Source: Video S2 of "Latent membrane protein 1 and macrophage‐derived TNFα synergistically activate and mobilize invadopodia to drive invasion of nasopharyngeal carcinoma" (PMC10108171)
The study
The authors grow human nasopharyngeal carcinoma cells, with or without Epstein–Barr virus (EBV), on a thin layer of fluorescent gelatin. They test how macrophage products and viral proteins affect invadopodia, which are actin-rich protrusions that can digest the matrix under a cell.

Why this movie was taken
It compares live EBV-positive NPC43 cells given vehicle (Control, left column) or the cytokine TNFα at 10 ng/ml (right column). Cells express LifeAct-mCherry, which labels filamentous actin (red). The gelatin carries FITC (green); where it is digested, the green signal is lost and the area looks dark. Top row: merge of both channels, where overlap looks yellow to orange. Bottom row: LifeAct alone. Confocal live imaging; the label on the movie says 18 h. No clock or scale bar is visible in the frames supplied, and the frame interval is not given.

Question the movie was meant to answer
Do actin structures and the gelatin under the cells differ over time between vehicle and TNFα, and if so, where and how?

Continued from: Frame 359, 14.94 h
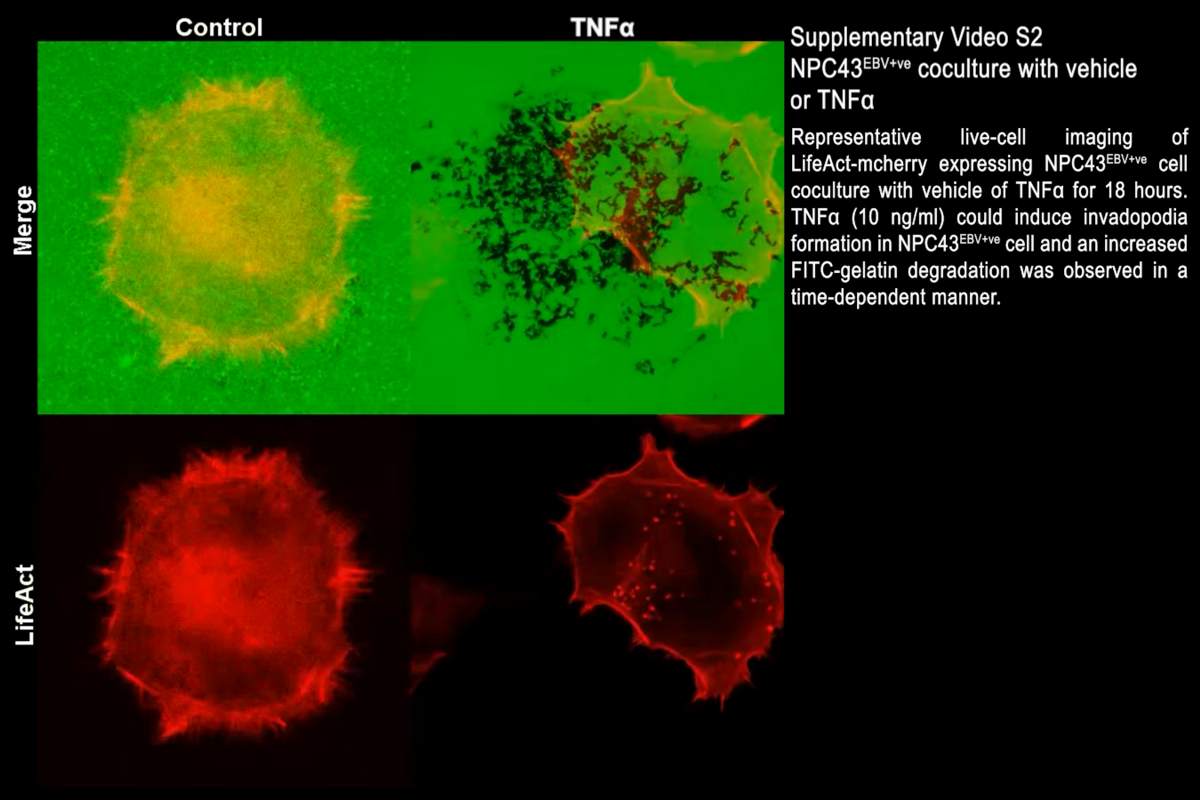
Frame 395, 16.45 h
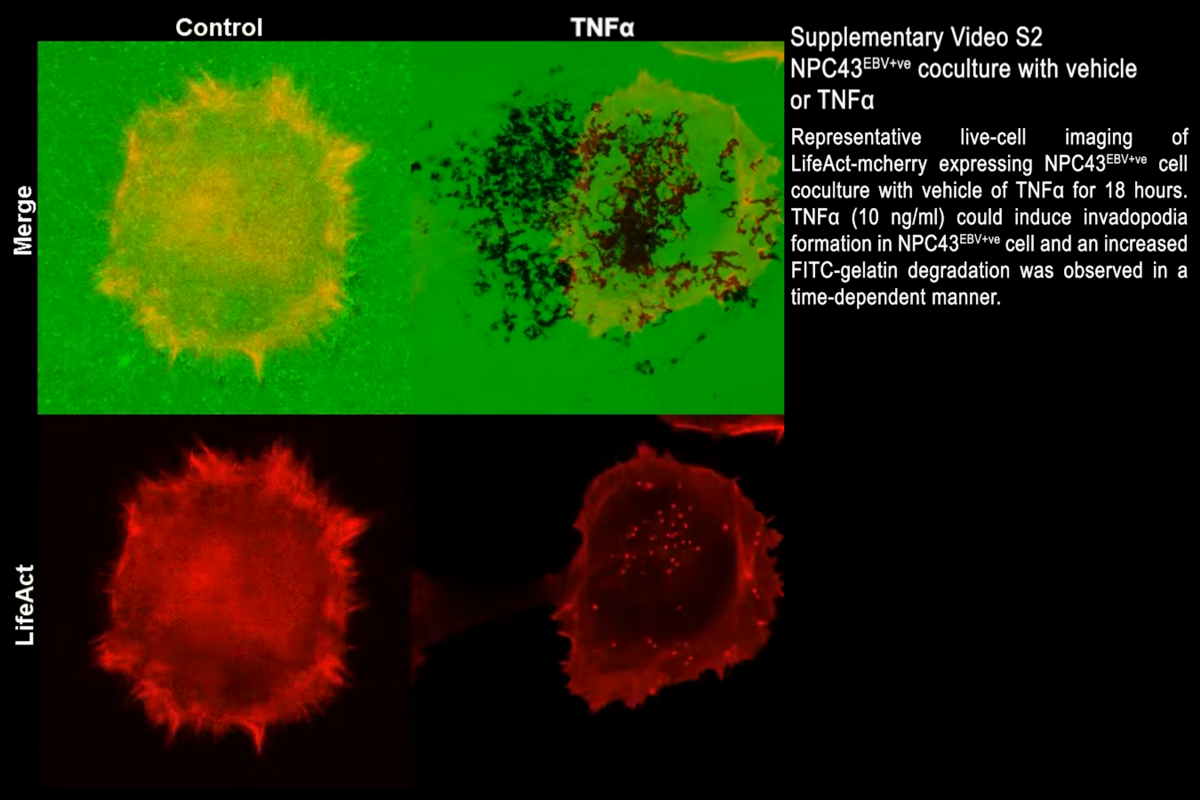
The TNFα cell swaps its tensed, concave margin for protrusion around most of its rim, and it builds many more invadopodia beneath its body. The lower hole-side bundle persists until about 15.45 h, then a spiky lamella replaces it and spreads downward over old holes by 16.45 h. On the outer side a bundle remains inside a newer fringe. Both fit Rac/Arp2/3-driven branching overtaking local myosin tension.

Its LifeAct puncta nearly double in number and shift from the lower hole-side area to a cluster in the upper centre, with a few near the lower margin. Digestion speeds up with them: the lower-central patch fills in, and holes become denser and more connected around the new upper cluster, supporting active invadopodia there. As the rim stops swinging across the gelatin, cores stay longer over the same place, which probably favours clearing an area over drawing separate tracks.

The dim cell across the holes sends out a tapered process that reaches this cell by 15.45 h, thickens, then dims by 16.45 h. It probably explains the earlier far-side strand, without proving that the ruffled sheet was a second cell.

The vehicle cell reshuffles its spikes, still without evident holes.

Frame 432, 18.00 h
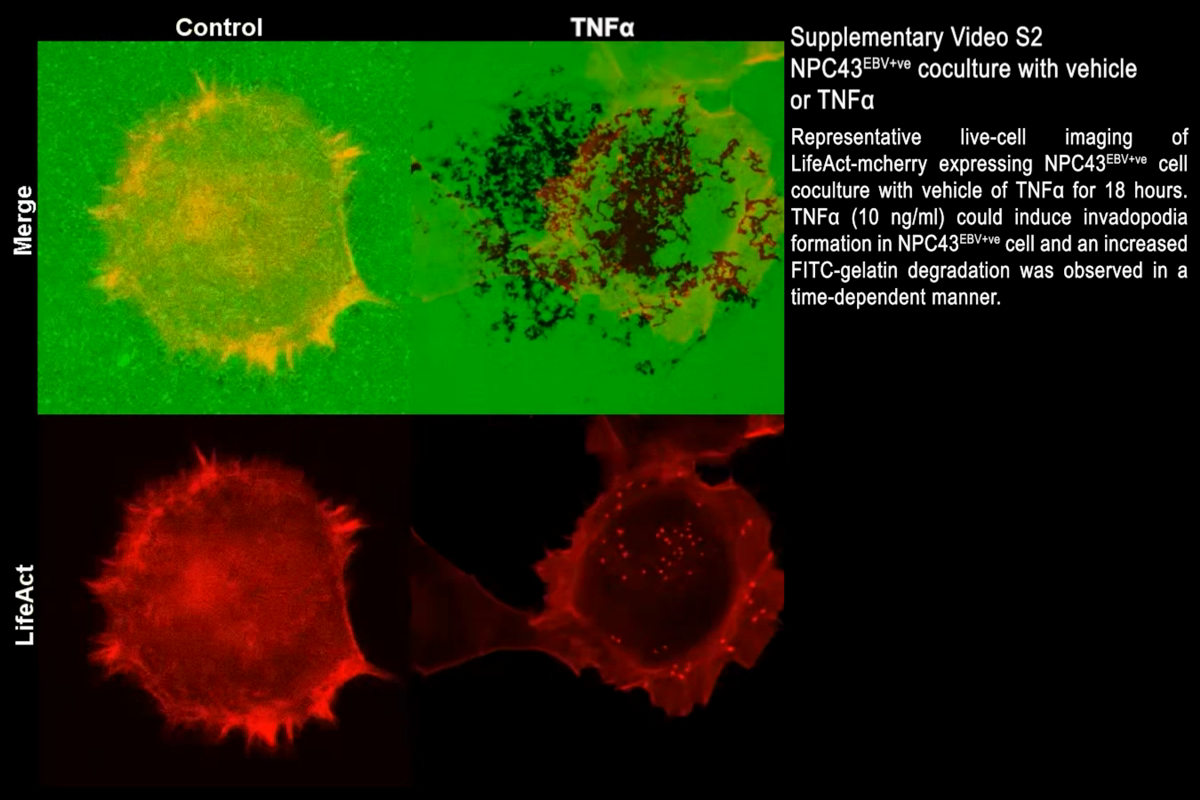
The TNFα cell keeps its invadopodia in place long enough to extend its cleared lower-central patch upward into one nearly continuous digested area. The upper-central LifeAct cluster persists throughout, and the gelatin beneath it loses much of its remaining fluorescence. Puncta near the outer and lower margins also overlie thickening tracks. Earlier single cores drew tracks; here a sustained group clears a field, which is the clearest match between a lasting cluster and local proteolysis.

Its hole-side edge draws into a concave arc by 16.95–17.20 h, then spreads back over old holes as a spiky lamella. By 18.00 h an actin ring separates this fringe from the puncta-bearing centre, probably a contractile boundary. The dim cell's process thins, then broadens into a taut-edged triangle joined to this cell, while another neighbour makes contact above from about 17.50 h.

The vehicle cell pulls one flank into a concave bundle ending in a pointed corner by 17.75 h, without evident holes. The contrast fits TNFα promoting invadopodia, but one featured cell per condition and no pre-treatment baseline cannot establish it.

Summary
Nasopharyngeal carcinoma cells spread by balancing actin protrusion against contractile bundles; competent cells also build ventral actin cores (invadopodia) that digest matrix. Holes in gelatin persist, while LifeAct puncta turn over. At 0 h the TNFα cell already had puncta over small holes. Digestion then continued almost throughout, raising the digested share of its field from about 0.2% to 17%. It quickened after 3.5 h, when winding tracks appeared, and stayed active as the cell moved outward, so hole area roughly doubled between 5.02 and 8.87 h. It was slowest at about 9–10 h, just after puncta reached their minimum. From about 10 h new tracks opened at the outer margin beside cores, and by 13.19 h bright cores occupied the outer body. The cell re-covered old holes from about 13.5 h and became polygonal by 14.94 h, when a lower-central patch was already almost cleared. Puncta then nearly doubled, and by 18.00 h a sustained upper-central cluster had extended that patch upward. Protrusions repeatedly broke past edge bundles, probably through Rac/Arp2/3 activity overcoming myosin tension. The vehicle cell rebuilt spikes and central actin throughout, staying nearly in place without evident holes.

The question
Partly. The two featured cells differ clearly: the TNFα cell carries ventral puncta and accumulates holes (0.00, 5.02, 13.19 and 18.00 h), first under its central body, then along its shifting inner side and outer margin, and finally as a cleared central patch. The vehicle cell has rim spikes and diffuse central actin over gelatin without evident holes in the same frames. Puncta on intact gelatin often gain holes close by within the next hour, far more often than random positions under the cell, which meets the usual requirement that actin puncta be matched to degradation (PMC4103095). The movie therefore links puncta to local digestion, and the difference is consistent with a TNFα effect. It cannot show causation: holes precede the first frame, there is no pre-treatment baseline, only one main cell per condition is shown, and scale and LifeAct brightness may differ. A dim neighbour probably made a few of the far-side holes.

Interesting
1. The TNFα cell leaves and re-covers its digested patch (8.87, 13.19 and 18.00 h). Altered matrix may hold it there, or neighbours may confine it. Confidence is high for the return, low for the cause. Track isolated cells on pre-digested, intact and protease-resistant gelatin.

2. Single cores drift and cut winding tracks (4.2–8 h and 10–12 h), whereas a stable cluster clears a whole area (15–18 h). The authors' close-up of one invadopodium from this cell (Video S4) shows the same drift. One core preceded visible darkening by only about ten minutes, but many others were never matched to a hole. Confidence is high for drift, low for a typical lag. Image LifeAct, Tks5 and pH-sensitive MT1-MMP at short intervals, with and without an MMP inhibitor, and test whether edge movement sets core drift.

3. Dim TNFα-field neighbours mostly spread without clear holes, yet a hole opened at about 6.3 h where only a dim cell lay. They may differ in TNF receptor signalling, EBV gene expression or invadopodia competence, although low LifeAct could hide their puncta. Confidence is low to moderate. Follow many cells from before TNFα addition with an NF-κB reporter, then stain the same cells for LMP1 and cortactin/Tks5.

